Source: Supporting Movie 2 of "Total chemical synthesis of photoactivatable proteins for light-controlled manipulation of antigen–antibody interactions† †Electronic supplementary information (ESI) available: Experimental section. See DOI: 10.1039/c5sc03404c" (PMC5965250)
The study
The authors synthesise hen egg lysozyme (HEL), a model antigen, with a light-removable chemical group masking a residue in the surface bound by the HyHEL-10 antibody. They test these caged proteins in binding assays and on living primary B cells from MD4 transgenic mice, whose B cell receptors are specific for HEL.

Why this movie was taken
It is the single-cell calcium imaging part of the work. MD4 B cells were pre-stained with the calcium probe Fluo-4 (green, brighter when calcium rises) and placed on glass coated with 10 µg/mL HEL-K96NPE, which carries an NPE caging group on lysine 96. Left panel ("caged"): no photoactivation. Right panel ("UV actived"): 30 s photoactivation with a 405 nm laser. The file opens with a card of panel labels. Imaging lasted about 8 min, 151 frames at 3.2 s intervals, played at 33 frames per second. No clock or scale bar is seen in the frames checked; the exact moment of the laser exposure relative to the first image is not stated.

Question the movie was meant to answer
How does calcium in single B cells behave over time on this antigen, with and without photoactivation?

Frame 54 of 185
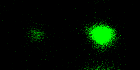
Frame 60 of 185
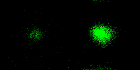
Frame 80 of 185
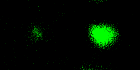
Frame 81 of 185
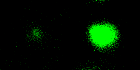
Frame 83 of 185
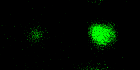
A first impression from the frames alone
Partial and full calcium rises may sit on one hidden beat of about 40 s, with the long gap being a missed full surge. Frames and earlier notes: full peaks fall near frames 54, 81, 107, 135 and 183, and smaller rises near 66, 95 and 147. In the sheets the cell is also somewhat brighter at frame 158 than at 153 or 163, and the notes record a weak hump about 30-40 s after frame 165. After the fourth peak, the rises near 147 and 158 and the late hump are spaced about 35-60 s apart and lead to the fifth surge. The last interval (about 154 s) is close to twice the earlier 83-90 s. Inference: a basic release cycle of about 40 s might first reach full regenerative release every second cycle, then fail near frame 158, where a full surge was almost due, and succeed two cycles later. That would be alternation with a dropped beat rather than a smoothly slowing oscillator. Store refilling or recovery of IP3 receptors from calcium inhibition could produce this. The sooner rise after the third peak (frame 113) does not fit well, and one cell with display saturation gives weak statistics.

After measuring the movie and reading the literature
Hidden calcium beat in B cell not supported
After its antigen was uncaged, one B cell fired four big calcium surges about 86 seconds apart and a fifth 154 seconds later with small rises between, but these small rises do not keep a hidden 40-second beat reliably enough to call the long gap a missed surge.

This is one B cell, five calcium surges and four intervals. The test that would decide the question, many uncaged cells with a store sensor, cannot be run here, and the tests that can be run mostly go against a hidden beat.

The events are real. After the antigen was uncaged, full surges peaked at frames 54, 81, 107, 135 and 183, giving intervals of 86, 83, 90 and 154 s. Nine weaker rises lie between them. Most stand well above the roughly 0.8 grey-level noise and involve the whole cell; the one at 171 is marginal. The authors' own trace in Fig 4B shows the rises up to frame 158 at matching times, so they are not a display effect.

Do they keep a 40 s beat? Five of six predicted mid-beats have a rise close by, which is why the idea is attractive. But the sixth, at frame 121, is a falling limb, and four of the nine rises are off the grid. Scored over eight detection settings, two give p just under 0.05 and six give 0.094-0.42. With surges masked, no 36-45 s component is significant (p = 0.30). That test found artificial humps of 0.2 log units in 78-80% of trials and larger ones almost always, but missed most at 0.1. The measured humps checked are 0.19-0.60. A strict beat should therefore probably have shown; a weak or patchy one could be missed.

Was a surge dropped? The hump at frames 156-158 comes 67-74 s after the fourth surge, somewhat early, and rises about 6.5 grey levels against 47-76 for a surge. At frames 161-163, when a surge was due, the trace is flat. A failed surge is possible, but so is a chance delay or slowing; one long interval cannot tell these apart.

The simplest account is irregular excitable signalling: recovery, then a surge at a partly random moment, with weaker releases between. Spike intervals in HEK293 cells are described this way, and Jurkat cells show coexisting release and influx oscillators. The source paper reports an irregular cycle for a cell on wild-type lysozyme (Fig S30). The mechanism in this cell is untested.

What is left as new is small. The paper states a cycle of 85-90 s and Fig 4B stops at 400 s; the movie runs to about 480 s and contains one 154 s interval. In this cell the rhythm is less regular than the text suggests. Movie 1 shows receptors, not calcium, and cannot test repetition.

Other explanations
1. A 40 s beat with alternate full release and one dropped surge (about 8%). For: 5 of 6 mid-beats have a rise; the four-beat grid alone gives p = 0.026-0.027 at raw thresholds 4 and 5, and 0.045-0.049 after allowing for three or four beats in the last interval. Against: the other 6 of 8 settings give p = 0.094-0.42; 4 of 9 rises are off the grid; frame 121 has none; the masked spectrum is negative with fair power. The whole-trace autocorrelation has only a faint shoulder near 42 s against peaks near 83 and 170 s, and a sharp 86 s surge train has that harmonic anyway.

2. Gradual slowing or failing drive, such as adaptation or store depletion (about 20%). For: the last interval is long. Against: intervals 1-3 show no trend. One long interval cannot separate this from chance.

3. Optical causes of the weak rises as a group: bleed, focus or spreading (about 5%; this does not explain the surges). For: the cell spreads through the movie, and the neighbour at the bottom edge surges at frames 113-117 with the central rise at 114; its other maxima (82, 103, 137) lie near central surges. Against: the rise at 114 is similar in the top and bottom halves (10.4 and 11.8), jumps are not shared, and the paper's trace contains the rises.

The remaining few per cent is left for causes not considered.

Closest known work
Nearest opened: PMC5965250 (source; calcium passages, Figs 3, 4, S29, S30). Same cell, same weak rises plotted, and irregular cycling reported for wild-type HEL. Left as new: one 154 s interval in the photoactivated cell, beyond the end of Fig 4B.

PMC10641176 (opened, passages): Jurkat T cells under antigen-receptor stimulation; IP3 receptor and CRAC oscillators coexist, and fast oscillations ride on a raised plateau when calcium entry is reduced. Same: antigen-receptor oscillations with more than one time scale. Differs: T cell line; no dropped beats in the passages read.

PMC12373179 (opened, passages): HEK293 spikes; intervals are random, made of spike duration, refractory period and a stochastic part. Same logic as the preferred account; different cell and stimulus.

PMC12341962 (opened, passages): HEK293 lacking STIM; spike shape changes within one trace, thin and broad spikes mixed. Different cell and genotype.

PMC7253181 (not opened; abstract opening): puffs and a second release mode build global IP3 signals.

Ten searches surfaced nothing on a dropped calcium beat in B cells; they match titles and abstracts only.

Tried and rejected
Repeated or spliced frames: none after the title card. Saturation: an annulus and a thresholded area give the same main events as the mean, and Fig 4B matches the times. Lamp or focus flicker: no shared jumps. Whole-trace autocorrelation: not decisive because of harmonics. The five listed rises alone give p < 0.001, rejected as circular because they were picked. All nine hand-measured rises give p = 0.082. A three-beat last interval fits worse (p 0.29-0.69). I first judged the masked spectral test to have little power; the injection check showed fair to good power for humps of 0.2 log units or more. Its AR(1) null is fitted to the same residuals, so it is approximate. Neighbour slivers at the frame edge have uneven intervals (bottom 106, 67, 35, 74 s; top 61, 131, 58 s), but are cut off, dim and open to spill from the central cell, so I do not count them. Two runs of the threshold test failed on an indexing error and were rerun without the event before frame 54. Movie 1 has no calcium signal.

